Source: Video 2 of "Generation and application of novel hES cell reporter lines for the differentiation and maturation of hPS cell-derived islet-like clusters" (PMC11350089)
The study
The authors insert fluorescent reporters into hormone and maturation genes of H1 human embryonic stem cells, differentiate the cells into islet-like clusters (SC-islets), and use the reporters to compare differentiation conditions, including adding the culture supplement N21 in the last stage (S7).

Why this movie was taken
It is part of the calcium tests on SC-islets from the INS-GCaMP6 line, in which the calcium sensor GCaMP6 (green, brighter when cytoplasmic calcium rises) is expressed from the insulin gene. This cluster was most likely differentiated with N21; the caption does not say so. It is held in a fibrin gel and perfused, first with 3 mM glucose (label "3mM"), then with a depolarizing solution (label "KCl"; 16.7 mM glucose + 60 mM KCl according to the methods). Confocal microscope, 20x objective, single panel. Imaging was at 0.2 frames/s (z-stacks) or 2 frames/s (single plane); which applies here is not stated, and no clock is printed. Scale bar 50 µm.

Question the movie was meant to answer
Does calcium in the insulin-reporter cells of this cluster change when the solution is switched, and in which cells?

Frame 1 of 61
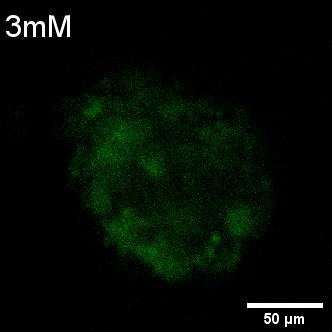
This SC-islet, roughly 130 µm across, is a ball of stem-cell-derived endocrine cells, and only those with an active insulin gene make GCaMP6, so the sensor reports calcium in the beta-like cells. In mature beta cells, glucose metabolism raises ATP, which closes K-ATP channels. The membrane then depolarizes, voltage-gated calcium channels open, and the calcium that enters triggers insulin granule release. At 3 mM glucose, most K-ATP channels should stay open, holding the membrane negative and calcium low. The coming KCl solution skips the metabolic steps: 60 mM potassium collapses the potassium gradient and depolarizes the cells directly. It therefore tests mainly whether these cells have working calcium channels. Although it also contains high glucose, a rise would say little about glucose sensing.

For now the insulin-reporter cells look mostly at rest, with weak GCaMP6 signal throughout the cluster. The signal is patchy, somewhat stronger in cell-sized spots and small groups, many near the periphery, and faint across much of the interior. Those brighter cells may hold more calcium or simply more sensor, since insulin-gene activity sets sensor level; the dim interior may contain non-insulin cells or lose light to depth. One frame cannot separate these or reveal spontaneous activity, so each cell's change from this baseline will be the informative measure.

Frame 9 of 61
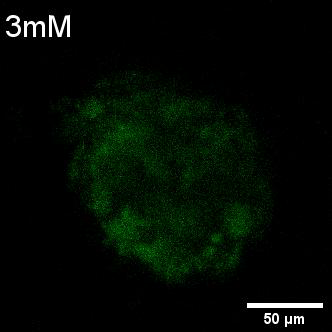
A few insulin-reporter cells are firing spontaneously at 3 mM glucose, so this cluster is less quiet than frame 1 suggested. One cell at the left margin roughly doubles its signal at frame 5 and is at rest again by 7. A crescent-shaped cell on the opposite, lower edge climbs more gradually, from frame 2 to 5, and falls back by 7. A cell at the upper-left margin flickers repeatedly: high at frames 1-2, low at 3-4, high again at 5-6. An interior cell, already bright at the start, dips, recovers around frames 5-6, then nearly disappears by frame 9. Its early brightness was therefore largely calcium, not just abundant sensor. Neighbouring cells stay nearly steady, which argues against focus drift.

Such rises probably reflect brief depolarizations opening calcium channels in cells whose K-ATP current does not fully hold them at rest; calcium release from the ER is another possibility. A subset of cells in other SC-islets also oscillates in low glucose [PMC9287162]. Here the four cells peak close together around frames 5-6 although they are not neighbours, which may be chance or a loose link. Cells between them do not join, so there is no spreading wave. In mature islets, gap junctions help keep beta cells uniformly silent at low glucose [PMC5040430], so weak coupling is plausible.

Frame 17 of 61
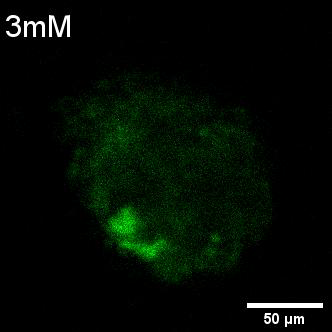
Spontaneous calcium activity at 3 mM glucose is now stronger, but it still belongs to individual insulin-reporter cells. A second interior cell, about 25 µm from the one that disappeared, rises from frame 10, peaks at 13 and is dark by 16; the first stays dark throughout. The upper-left marginal cell and the crescent on the lower edge, both active earlier, fire again around frames 12-14, and the left-margin cell brightens again at 13. These cells therefore fire repeatedly. A rounded cell at the lower right loses more than half its signal from frame 13 to 17. With some cells falling as others rise, early arrival of KCl is unlikely, since it should depolarize them all.

The strongest event is at the lower-left margin, where one cell or tight group climbs from about frame 13 to 17, and an elongated neighbour jumps only at 17. Gap junctions or a secreted signal may link these two, though one sequence could be coincidence. The left-margin cell on their other side is already back at rest by 17, so any coupling is local. The slow climb probably reflects sustained calcium entry or a run of unresolved spikes.

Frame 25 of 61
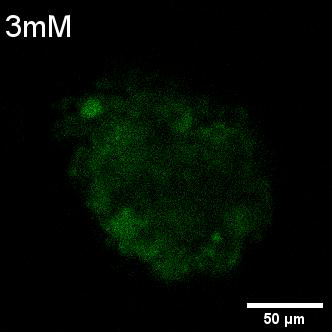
The insulin-reporter cells that were most active have now cleared their calcium, and others have taken over, so the 3 mM activity is recurring and mostly asynchronous. The lower-left pair stays high through frame 18. By frame 20 the elongated cell is close to its earlier level, while its rounded partner (or group) falls more gradually. Closing calcium channels plus pumping out of the cell and into the ER would explain this; the unequal decay suggests that any coupling between them is loose.

New rises appear far apart. A cell on the upper right brightens by frames 20-21 and is nearly back by 25, while an upper interior cell first switches on at 23-24. The crescent on the lower edge fires for the third time at 19-21. The upper-left marginal cell rises, dips at 22, then strengthens, again firing repeatedly. The left-margin cell beside the lower-left group flares only at 22, after that group has largely decayed, which fits independent firing better than a spreading wave. These weak, scattered events probably reflect incomplete K-ATP restraint in individual cells; in immature SC-islets, the K-ATP opener diazoxide reduces insulin release at low glucose [PMC9287162]. The cluster as a whole has not responded, as expected before KCl.

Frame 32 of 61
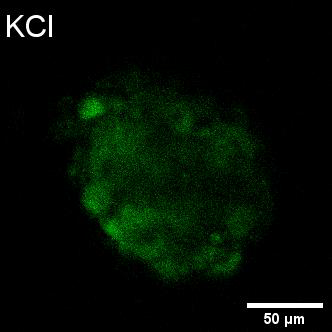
The insulin-reporter cells are beginning a shared calcium rise, the first in this movie, just after the switch to KCl. With 60 mM potassium outside, the membrane should settle near -20 mV, enough to open voltage-gated calcium channels in many cells at once. Before the switch, activity stayed individual: the upper-left cell faded to near background by frame 29, while an upper interior cell strengthened through frame 30.

The upper-left cell rises again at 31, which alone could be another spontaneous event. By 32, however, it exceeds its frame 25 level, and separate cells along the left, lower-left and lower-right margins brighten together, with a weaker rise on the upper right and left interior. This synchrony probably reflects the common stimulus, not coupling. The stronger margin may receive potassium first or simply be easier to image. The upper interior cell and a small lower-right spot do not join; the former dims, so the response is still uneven. Slight tissue movement may contribute to some local differences.

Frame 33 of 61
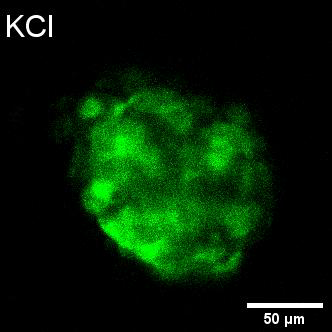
The KCl response now involves most of the cluster: insulin-reporter cells in both the interior and the margin raise calcium within a single frame, lifting the cluster's mean signal about 2.6-fold over frame 32. Sustained depolarization is probably holding voltage-gated calcium channels open, letting calcium enter faster than pumps can remove it. The strongest signal is along the lower-left margin and in the left-margin cell, with parts of both at the top of the display range, so their true peak is hidden. Relative to rest, though, the deep interior gains most, roughly 4- to 4.5-fold against about 3-fold in the outermost layer. Much of the dim interior therefore held sensor-expressing cells at low calcium. The margin's small lead at frame 32 fits potassium reaching the outer cells slightly sooner.

The response is still uneven. Patches on the right and lower right remain dark by comparison and may be non-insulin cells, or cells with little sensor or few channels, although some of them also gain signal, partly perhaps as haze from bright neighbours. The upper-left marginal cell, already high at 32, rises only a little further. The small lower-right spot barely changes while cells around it brighten, so it may be a cell that cannot respond, or debris; its steadiness also argues against a large focus shift.

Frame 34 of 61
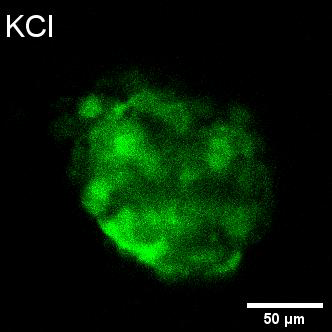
The KCl response is already past its peak in many insulin-reporter cells, although the whole cluster still holds more calcium than before the switch. The upper-right interior group, among the brightest one frame ago, loses about a fifth of its signal, as do the central interior and the rounded lower-right cell, and the core of the left-margin cell dims as well. The lower-left marginal cells, the upper-left interior cell and the crescent on the lower-right edge barely change.

Since potassium is presumably still raised, the cells should remain depolarized. The early fall therefore probably reflects calcium channels inactivating, with pumps catching up; in insulinoma beta cells, calcium current does inactivate during long depolarizations [PMC4126658]. The cells that hold up may have slower inactivation or slower clearance. For the lower-left cells, however, part of the signal still sits at the top of the display range, so an early decline there could be hidden. The small lower-right spot stays nearly steady and cells differ in how much they fall, which argues against bleaching or a focus shift as the main cause.

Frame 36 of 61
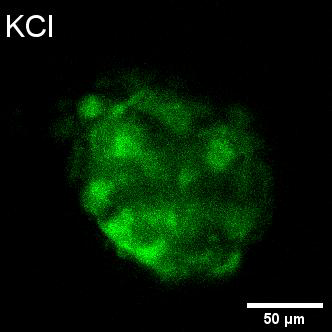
The insulin-reporter cells that had held out are now losing calcium too, so the decline after the KCl peak has become general. The lower-left marginal cells and the upper-left interior cell, nearly unchanged at frame 34, lose about 10-15% over both frames, and the crescent on the lower-right edge about 10%. The upper-right group changes less, having already made most of its fall, and the small cell at the upper-left margin fades only slightly. These cells therefore mostly differ in when and how fast they decline, which weakens my suggestion that some have channels that resist inactivation. In the lower-left cells part of the delay probably comes from the display range hiding the peak, but the crescent was not limited in that way, so its later decline looks real.

Calcium remains above the pre-KCl level in most of the cluster, probably because residual channel opening still partly offsets extrusion and ER uptake. Bleaching could now contribute to such a shared fall, but 31 earlier frames without a comparable cluster-wide loss make it an unlikely main cause.

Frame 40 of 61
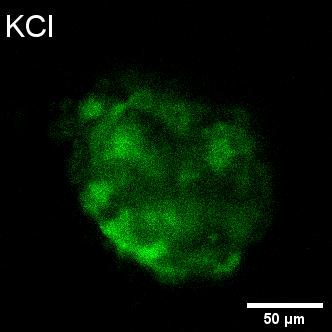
The insulin-reporter cells have moved from a fast fall into a slow decline, with calcium still elevated across much of the cluster. Over these four frames most groups lose a similar share of their signal, about 10-20%: the upper-left interior cell, the elongated lower-left cell, the upper-right group and the left-margin cell. The rounded lower-left group and a small central cell lose about a quarter, and the crescent on the lower-right edge the least. This looks like the start of a plateau: channels that have not inactivated probably still admit calcium, while membrane pumps and ER uptake nearly balance it. Bleaching could add to so slow and shared a drift.

One cell departs from this. The rounded cell at the lower right, which joined the KCl rise and fell quickly, flares for a single frame at 39 to near its level at frame 34 and drops back at 40, while its neighbours stay level. So high potassium has not silenced all separate activity. This cell may not be fully clamped at the depolarized voltage, or may release calcium from the ER in bursts; one flare cannot tell.

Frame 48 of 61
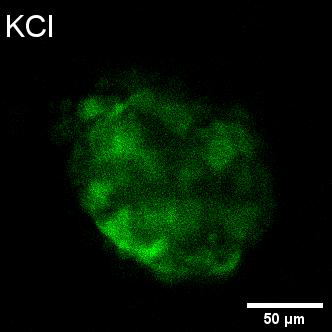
Most insulin-reporter cells remain on the KCl plateau, with calcium drifting down only slightly over these eight frames. The small central cell loses the most, about a fifth; the left-margin cell, the upper-right group, the upper-left interior cell and the crescent lose roughly a tenth, and the lower-left marginal group holds nearly steady. So slow a change, after the fast fall at frames 34-36, suggests that calcium entry through the channels still open nearly matches pumping out of the cell and into the ER. Slow channel inactivation could account for the remaining drift. Bleaching is a weaker explanation, because the small lower-right spot keeps its brightness.

The rounded lower-right cell continues to act on its own, brightening by about half at frame 43, again, more weakly, around 46, and falling between, while cells around it stay level. With the flare at 39 this makes a recurring signal, far larger than the fluctuations in steady cells. Potassium depolarization should leave little room for firing by voltage-gated channels, so repeated ER release, or incomplete depolarization of this cell, is a plausible source. Most other cells show no such flares, which fits a membrane clamped near a depolarized voltage. The dark patches between responding cells persist, consistent with non-insulin cells or cells with little sensor.

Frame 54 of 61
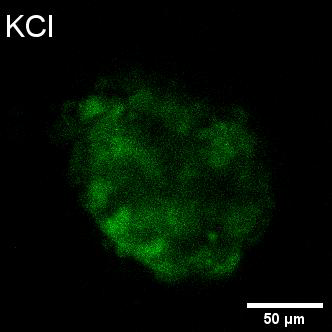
The insulin-reporter cells leave the plateau at the end of this interval: calcium holds nearly steady through about frame 52, then falls across much of the cluster in frames 53-54. The elongated lower-left cell and the upper-left interior cell each lose about a third of their signal, and the latter fades into its surroundings. The left-margin cell and upper-right group dim by about a fifth to a quarter, while the small upper-left marginal cell largely holds. Before the fall, the rounded lower-right cell flares twice more, at frames 49 and 51.

So late and shared a fall after a long plateau suggests that calcium entry has dropped below extrusion. A companion cluster from the same study, recorded under the same labels, leaves its plateau over these same frames. That points to the solution rather than to this cluster: potassium is probably starting to wash out despite the label, letting the membrane repolarize and the channels close. Channel inactivation would more likely be gradual and differ between clusters, and bleaching should not accelerate like this. The small lower-right spot keeps its position and brightness as its neighbours dim, so a focus shift is unlikely to cause most of the loss.

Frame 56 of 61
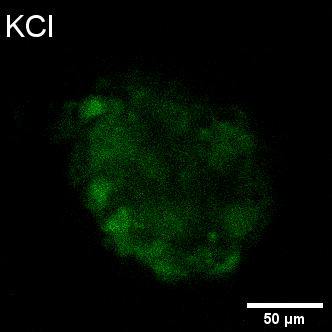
The insulin-reporter cells keep clearing calcium, so the fall that began at frames 53-54 is a real end to the plateau rather than a brief dip. Most of the loss comes by frame 55 and then slows: the lower-left marginal group, the upper-left interior cells and the upper-right group all dim, and by 56 much of the interior is faint, about 1.2-1.3 times its level just before KCl. Pumps now outpace entry, probably because potassium is washing out, the membrane is repolarizing and calcium channels are closing, although the label still reads KCl. The companion cluster also reaches its low at frames 55-56, which supports a shared change of solution. The small lower-right spot and the cluster outline stay in place, so a focus shift is a weaker explanation.

Cells no longer decline together. The upper-left marginal cell holds, the left-margin cell dips at 55 and partly recovers, and the rounded cell on the lower right stays level, without the one-frame flares it showed on the plateau. If the membrane clamp is easing, separate activity could be returning, but these changes are too small to call spontaneous firing.

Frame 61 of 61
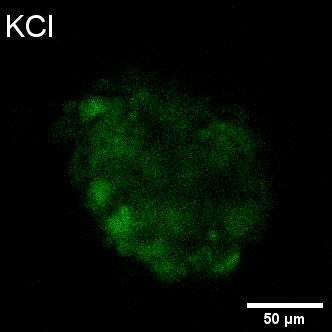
The insulin-reporter cells have stopped losing calcium steadily. Much of the cluster regains some between frames 57 and 59, the mean by about a fifth and parts of the interior by almost half, then gives most of it back by 61. The elongated lower-left cell, the upper-left interior, the upper-right group and the left-margin cell share this rise and fall, while the upper-left marginal cell does not join. The companion cluster shows the same small rebound, peaking at the same frame. The cause is therefore probably outside the cells: a brief return of potassium as solutions mix during washout, or another step in the perfusion, would reopen some channels. Since washout need not be smooth, this is compatible with potassium leaving, though nothing in the movie reports the bath itself. Independent ER release is unlikely to coincide across two clusters.

Over the whole movie, most insulin-reporter cells respond to the switch with a fast, shared rise and a decaying plateau, unlike the scattered firing at 3 mM. That supports functional depolarization-driven calcium entry, probably through voltage-gated channels, but does not test glucose sensing or show insulin release.

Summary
This SC-islet's insulin-reporter cells carry GCaMP6, which reports calcium entering when the membrane depolarizes. At 3 mM glucose, open K-ATP channels should keep them quiet. Instead, through frame 30, scattered cells fire: a left-margin cell (5, 13-16, 22), a crescent on the lower edge (about 5, 12 and 20), two different interior cells (to about 7, and 10-15), a lower-left pair (13-20) and an upper-left marginal cell (repeatedly). After the switch to KCl at frame 31, calcium rises at several margins in frame 32 and through most of the cluster by 33, because high potassium probably opens voltage-gated calcium channels in all cells at once. Calcium falls quickly in frames 34-36, then settles onto a slowly declining plateau to about 52, as residual entry nearly balances pumping. A second fall follows in 53-55, and a small rebound peaks at 59. By 61 the cluster is near but still above its level just before KCl, with the left-margin cell and the lower-right edge staying highest relative to rest. At the stated imaging rates, and if no frames were dropped, one frame is 0.5 or 5 s.

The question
Yes: calcium in most insulin-reporter cells rises when KCl arrives. The cluster's mean signal is about 3.5 times its 3 mM level at frame 33. The absolute signal is strongest along the lower-left margin and in the left-margin and upper-left interior cells, where part of it exceeds the display range; the gain relative to rest is largest in the deep interior. The question of which cells respond is answered only partly. Nearly every region gains signal, but haze from bright neighbours may contribute, and dark patches may be non-insulin cells, cells with little sensor, or silent cells. One small lower-right spot does not respond and also shows that focus and bleaching changed little. The response shows depolarization-driven calcium entry. It does not show glucose sensing, because glucose and potassium changed together. The study's companion cluster responds similarly, but one cluster each cannot show an effect of N21.

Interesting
First, cells fire separately at 3 mM glucose. This may mean incomplete K-ATP restraint and weak gap-junction coupling, both plausible in immature beta cells; a subset of cells in other SC-islets also oscillates at this glucose level [PMC9287162]. Some distant cells peak together (around 5 and 13), but the activity as a whole is not synchronized. I am confident of the firing, less of the cause. Diazoxide should silence it if K-ATP channels can restrain these cells; connexin-36 staining and correlation analysis of longer recordings would test coupling.

Second, one rounded cell at the lower right keeps flaring during KCl, at frames 39, 43, 46, 49 and 51, while its neighbours stay level. A cell held depolarized should not fire, so ER calcium release or incomplete depolarization may be at work. I am confident of the flares, not of their source. Emptying the ER with thapsigargin, or blocking calcium channels with nifedipine, would separate these.

Third, calcium falls again at 53-55 and rebounds at 59 while the label still reads KCl, and the companion cluster does both at the same frames. A change in the solution, probably potassium washing out, is therefore the most likely cause; confidence is moderate, because nothing reports the bath. A dye in the perfusate would settle it.

